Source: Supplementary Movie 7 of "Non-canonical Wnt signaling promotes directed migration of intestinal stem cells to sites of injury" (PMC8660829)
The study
The authors film intestinal stem cells (ISCs) in living, whole-mount midguts dissected from adult female Drosophila, with or without tissue damage (oral infection with the bacterium Ecc15, or a laser wound), and test which signals and cytoskeletal proteins affect how the cells behave.

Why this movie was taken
It is the uninfected control for movies of actin in ISCs. LifeAct-GFP (green, labels filamentous actin) and mCherry with a nuclear localisation signal (red, labels nuclei; yellow-orange where it overlaps green) were expressed in ISCs for four days. The fly was fed 5% sucrose only for 16 h (mock treatment); the gut was then dissected, treated with 0.1% DMSO (solvent control) for 30 min, and imaged ex vivo in the posterior midgut by spinning disk confocal microscopy. Single panel, 63 x 63 µm (230 x 230 pixels, about 0.27 µm per pixel), no scale bar. 16 frames, 10 min apart; printed clock (hours:minutes:seconds) runs from 00:00:00 to 02:30:00. Unlabelled cell types are not visible.

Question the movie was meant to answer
How are actin, cell shape and cell position arranged in ISCs of an uninfected gut, and what, if anything, happens to them over 2.5 h?

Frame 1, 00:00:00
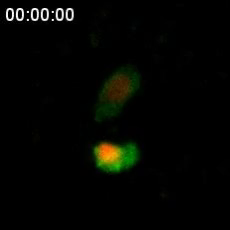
The fly midgut is a single-layered epithelium of large absorptive enterocytes and scattered enteroendocrine cells, renewed by small, diploid ISCs that sit basally, usually where three enterocytes meet (PMC9545526). In an undamaged gut ISCs divide rarely; damaged enterocytes release stress and growth signals such as the cytokine Upd3 that drive them to proliferate (PMC6761285). Whether damage also changes their shape or position depends on actin, which can hold a cell still or push out protrusions. This uninfected, solvent-treated gut sets the baseline.

Two labelled cells lie about 6 µm apart, the space around them presumably filled by unlabelled enterocytes. One is a spindle roughly 17 µm long, with an oval nucleus aligned to its long axis and a tapered end pointing toward its neighbour. The other is compact, about 12-13 µm across, with its nucleus to one side and a nucleus-free lobe on the other. LifeAct fills the lobe about as strongly as the rest of the cell and is highest along the edge facing away from the spindle cell, so the lobe is not an actin-rich front. It could be a broad, resting extension of the kind described in fixed guts (PMC6874589), or part of an adjoining cell whose nucleus is out of focus. The spindle cell's weaker signal in both markers probably reflects lower expression or greater depth, not less actin alone. Neither cell shows thin filopodia or a mitotic figure, but one frame cannot show whether they are stationary.

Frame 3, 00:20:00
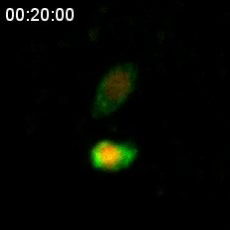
The compact cell changes shape and shifts its actin slightly without leaving its place. Over 20 min its nucleus-free lobe narrows from a rounded bulge to a blunt taper, mostly in the second 10 min, yet the cell keeps its overall length of about 13 µm, so the lobe has neither extended nor retracted. LifeAct enrichment moves from the edge facing away from the spindle cell to the end opposite the lobe, while the nucleus sits about 1 µm nearer the cell's middle. Local actin turnover and tension could do this, but a slight tilt or focus change would look similar, and LifeAct fills this cell too evenly to separate cortex from cytoplasm. The lobe now merges smoothly with the nucleated body, which favours a single cell without proving it.

The spindle cell keeps its shape and orientation and drifts about 1 µm, together with faint specks in the surrounding tissue. The compact cell's nucleus does not follow that drift, so the two nuclei end about 1 µm farther apart. So far these ISCs show modest shape changes in place, with no sign of migration or division.

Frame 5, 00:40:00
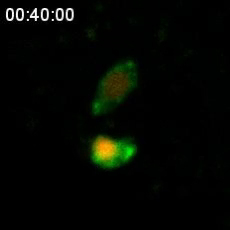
The compact ISC shifts its strongest actin from one end to the other without travelling. LifeAct fades at the end opposite the lobe, and by 00:40 a dense focus about 2 µm across sits near the lobe's tip. The tip is slightly more pointed at 00:30 and blunt again at 00:40, with the cell still about 13 µm long, so the focus accompanies no lasting extension. It could be local actin assembly, contraction or an adhesion, or a cortical fold brought into focus; LifeAct alone cannot distinguish these. The nucleus moves about 1 µm away from the lobe and toward the spindle cell, reversing its earlier inward shift.

The spindle cell also changes its actin pattern: at 00:30 faint LifeAct foci lie on its two flanks just beyond the nucleus on the tapered side, and at 00:40 they lie near its two tips. Its orientation holds and it measures about 1 µm longer as the far end sharpens. The gap between the cells narrows by about 1 µm, back to roughly where it began, and nuclear mCherry stays confined, so actin looks locally dynamic in cells that neither migrate nor enter mitosis.

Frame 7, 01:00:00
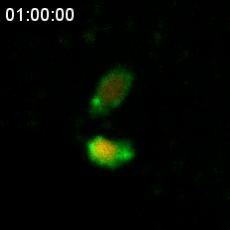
The compact ISC now carries strong LifeAct at both ends, so its actin polarity is not fixed. The focus in the lobe weakens by 00:50 but persists near the tip, while by 01:00 a bright rim has reappeared around the nucleated end, where LifeAct had faded earlier. The cell remains about 13-14 µm long and the lobe does not advance, so this looks more like local actin turnover than a committed leading edge, though a small focus change could contribute.

In the spindle ISC the tip foci fade by 00:50, leaving fainter ones beside the nucleus, and by 01:00 one compact spot, about three times as bright as the rest of the cell, lies on one flank just beyond the nucleus and about 4 µm back from the tapered tip. The far end rounds and the cell is 1-2 µm shorter than at 00:40, consistent with mild contraction or tilt. A very faint arc between the cells could be a thin process, but it barely exceeds background. Both nuclei stay intact. They come about 1 µm closer together, mainly because the spindle nucleus shifts slightly more than the tissue drift, too little to call migration; neither cell divides.

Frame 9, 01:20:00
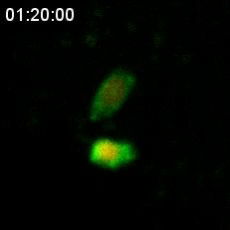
The compact ISC redistributes its actin again while staying in place. By 01:10 the cell has rounded, and the focus in its lobe has spread into a broad LifeAct band beside the nucleus as the rim at the nucleated end dims. By 01:20 the band has weakened, the lobe is narrower, and the nucleated end is bright again. The cell stays about 13 µm long, so this rounding is brief. It probably reflects changing cortical tension and actin turnover rather than sustained protrusion, though the less distinct nuclear edge at 01:20 suggests that focus or tilt contributes.

In the spindle ISC, the bright spot beside the nucleus is gone by 01:10, leaving a weaker one across the nucleus that also disappears. The tapered end then sharpens and the earlier slight shortening largely reverses, arguing against progressive contraction. The faint arc between the cells persists without growing, so a stable thin process remains possible but unproven. Neither cell migrates or divides.

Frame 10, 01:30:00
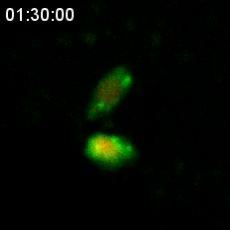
Both ISCs reorganise their actin again within settled cell bodies. In the spindle ISC, compact LifeAct foci reappear on either side of the nucleus, one at the far end and a smaller one set back from the tapered tip. The cell keeps its length and orientation. Because similar foci formed and faded earlier, they look like recurring, short-lived actin patches, perhaps at contractile or adhesive sites, rather than the start of a protrusion. A changing focal plane could also bring fixed patches into view.

In the compact ISC, the angular, actin-rich nucleated end rounds into a smooth oval and its bright rim softens, while two small foci appear, one where the lobe meets the nuclear region and one near the lobe's tip. The cell looks 1-2 µm longer and broader, and its gap to the spindle cell is about 1 µm narrower, but its outline is also blurrier, so tilt or defocus may explain much of this. The lobe tip does not advance. Nuclear mCherry stays confined in both cells, giving no sign of mitosis.

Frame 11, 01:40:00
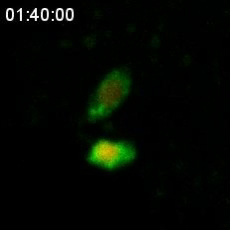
The compact ISC returns to its earlier dimensions, so the enlargement at 01:30 was transient, either a brief relaxation or, more likely given the blur, tilt or defocus. It is again 13-14 µm long and roughly 1 µm narrower, with the gap to the spindle cell reopened by about 1 µm. The nucleated end is angular once more, drawn into a small LifeAct-labelled corner. The two lobe foci have dispersed into a broad, even signal, and the lobe is blunter without having advanced. This fits actin patches that turn over within about 10 min, probably with small changes in tension reshaping the cell in place.

In the spindle ISC, the far-end focus is gone, while two adjoining LifeAct patches now occupy the tapered end, which is wider and blunter. Actin has become biased toward the end facing its neighbour, but the tip gains little or no ground, so this is not yet a protrusion. The faint arc remains near background. Both nuclei stay compact, with no sign of division or net migration.

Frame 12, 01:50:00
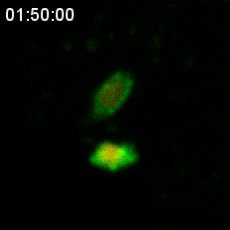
The spindle ISC's bias toward its neighbour does not last: both LifeAct patches at its tapered end are gone within 10 min, leaving a slimmer, faint taper and a more even signal along the cell's two flanks. The tip gains no clear ground, so those patches were not the start of a sustained protrusion. They were probably short-lived contractile or adhesive sites, or they left the focal plane.

The compact ISC gathers actin again where the lobe meets the nuclear region, the place where a focus appeared at 01:30. A shallow notch forms nearby on the side facing the spindle cell, and a small LifeAct-rich corner sharpens on the opposite side. Local cortical contraction could pinch the cell this way, but its length stays near 13 µm and the lobe does not advance.

Both cells shift by just under 1 µm along with faint specks elsewhere in the tissue, which supports tissue drift rather than migration. Neither nucleus shows signs of division.

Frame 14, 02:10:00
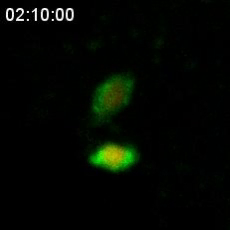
The compact ISC settles into a more symmetrical shape, its nucleus now near the middle and LifeAct strong on both sides. By 02:00 the dense focus where the lobe met the nuclear region has thinned to an arc beside the nucleus, and the lobe narrows. By 02:10 the notch has filled in and LifeAct is strong at both ends. Relaxation of a local contraction would explain this, though tilt could contribute. Length stays near 14 µm, and the nucleus lies about 1 µm farther from the end opposite the lobe than at 01:50, so it has been displaced within an outline that hardly changes. With cytoplasm now flanking a central nucleus, the lobe looks more like part of the same cell than a neighbour or committed protrusion.

In the spindle ISC, the tapered end facing its neighbour fills out by 02:00, then thins and dims by 02:10 as the main body becomes about 1 µm broader and LifeAct strengthens along one flank. This is another transient change. The nucleus keeps its size between these two frames, so a change in the tapered cytoplasm or a local tilt of that end is more likely than a shift of the whole cell out of focus.

Both nuclei shift just under 1 µm, close to the drift of nearby specks, with no sign of migration or mitosis.

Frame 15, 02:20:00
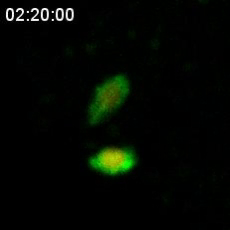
The compact ISC breaks its brief symmetry as actin gathers at its blunter end. There the LifeAct already present condenses within 10 min into a dense focus about 2 µm across, while the narrower end rounds and dims. The cell stays about 13-14 µm long and the focus sits within the existing outline, so this is probably another patch of actin assembly or contraction rather than a protrusion. Slightly more LifeAct now overlies the nucleus, so the optical section may be grazing the cortex, and tilt could account for part of the change.

The spindle ISC regains its slim form with a distinct taper toward its neighbour and a more even LifeAct signal. The taper was already faintly present and its outermost edge gains no ground, so its thinning at 02:10 was probably mostly focus or tilt, not retraction. Only an isolated faint smudge remains clear between the cells, weakening the case for a connecting process. Nuclear mCherry stays confined in both cells, with no sign of mitosis. Each nucleus moves about 1 µm, but in different directions, leaving them roughly 1 µm farther apart: a small displacement within or of the cells beyond shared tissue drift, and too small to count as migration.

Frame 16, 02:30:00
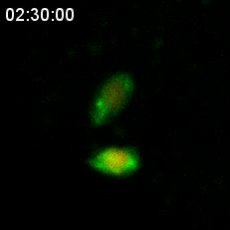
The compact ISC draws its narrower end into a faint point while the rest of the cell stays put. The faint tip lies about 1 µm farther from the nucleus than at 02:20, making the cell about 14.5-15 µm long, but the bright cell body has not lengthened. The opposite end and nucleus move only with the roughly 1 µm tissue drift, so this could be a small protrusion or a thin edge tilted into focus. The dense LifeAct focus at the blunt end has weakened and spread, again suggesting turnover within 10 min.

The spindle ISC forms a compact LifeAct focus beside its nucleus on the tapered side, with a fainter patch at the far end, while its tip gains little or no ground.

Over 2.5 h both ISCs redistribute actin locally but keep their outlines, places and orientation and do not divide. Their nuclei end as far apart as they began, about 18 µm, after coming as close as about 15 µm. In the paper's companion movie of an infected gut, ISCs instead push out broad, actin-rich protrusions and change length by several micrometres. The cells here are therefore largely static by comparison, fitting quiescent cells in an undamaged gut, though two cells are a small sample and ten-minute sampling could miss brief protrusions. The last extension cannot be followed further.

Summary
Fly ISCs sit basally beneath enterocytes and, in an undamaged gut, divide rarely. They must keep shape and adhesion while their actin stays able to remodel. Here two labelled ISCs do this for 2.5 h without leaving their places.

The compact ISC starts with its nucleus to one side and a nucleus-free lobe on the other (00:00). Its strongest LifeAct shifts between the ends: to a focus in the lobe (00:40), to both ends (01:00), and through brief patches (01:30-01:50). From about 01:00 its nucleus gradually moves toward the lobe within a nearly unchanged outline, reaching the middle by 02:10. By 02:30 the end opposite the original lobe has a faint point, and the cell measures about 14.5 µm instead of 13 µm.

The spindle ISC keeps its orientation and a length near 17 µm while LifeAct foci come and go (00:40, 01:00, 01:30, 02:30). Actin turnover and tension probably drive these changes, with focus or tilt contributing. Nuclear mCherry stays confined, and neither cell divides.

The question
Answered for these two cells. In this uninfected gut, one ISC is a smooth spindle and the other a compact cell with a blunt lobe. LifeAct is spread through the cell, with an edge rim only sometimes visible in the spindle cell (clearest at 01:50) and none resolved along most of the compact one; small foci differ between sampled frames, and there is no lasting leading edge (00:00, 01:00, 01:30, 02:10). Cell position is stable: the gap stays near 4.5-7 µm apart from about 3.6 µm at 01:30, and the nuclei, 15-19 µm apart, end about 18 µm apart, as they began. Tissue drift accounts for about 1.5 µm net, and each nucleus moves only about 2 µm relative to it. Outlines are largely static: they overlap about 90% between frames, and the clearest possible protrusion is the faint point at 02:30. Undamaged ISCs with cytoplasmic GFP in the paper's Movie 1 also move only 1-3 µm and change length by 1-3 µm. In infected gut (Movie 8), ISCs push out broad, ruffling actin-rich fronts, one lengthening from about 25 to over 30 µm. What is quiet here is therefore protrusion and travel rather than every local actin change. Two cells, ten-minute sampling and uncertain focus limit the answer.

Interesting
The spindle ISC repeatedly forms LifeAct foci in the zone between its nucleus and tapered tip (00:30, 00:40, 01:00, 01:10, 01:30, 01:40, 02:30), but only occasionally at the far end (00:40, 01:30, and faintly 02:30). They change flank and distance, so this is a favoured region, perhaps adhesive or contractile, rather than one fixed site. I am fairly sure of the recurrence, but not of its cause. Faster z-stacks with tagged myosin II and integrin would test it.

The compact ISC's nucleus moves from one side to the centre as the cell's taper switches ends (00:00 versus 02:10 and 02:30). It shifts about 2 µm relative to the tissue while the cell's outline hardly moves, so its polarity may be changeable, with the nucleus repositioned by cytoskeletal forces. I am fairly sure of the projected change, less sure it is not tilt. 3D imaging with a membrane marker, with and without myosin or microtubule inhibition, would help.

LifeAct over the nucleus rises about 1.9-fold in the spindle cell but only 1.3-fold in the compact one, while nuclear mCherry falls by about 15-35%. Actin could be increasing after dissection. However, unlabelled specks in the tissue also roughly double in brightness by about 01:00, so a change of focus or display probably contributes, along with mCherry bleaching. My confidence in a biological cause is low. Full-volume intensity measurements, varied light exposure and fixed time points stained with phalloidin would separate these.

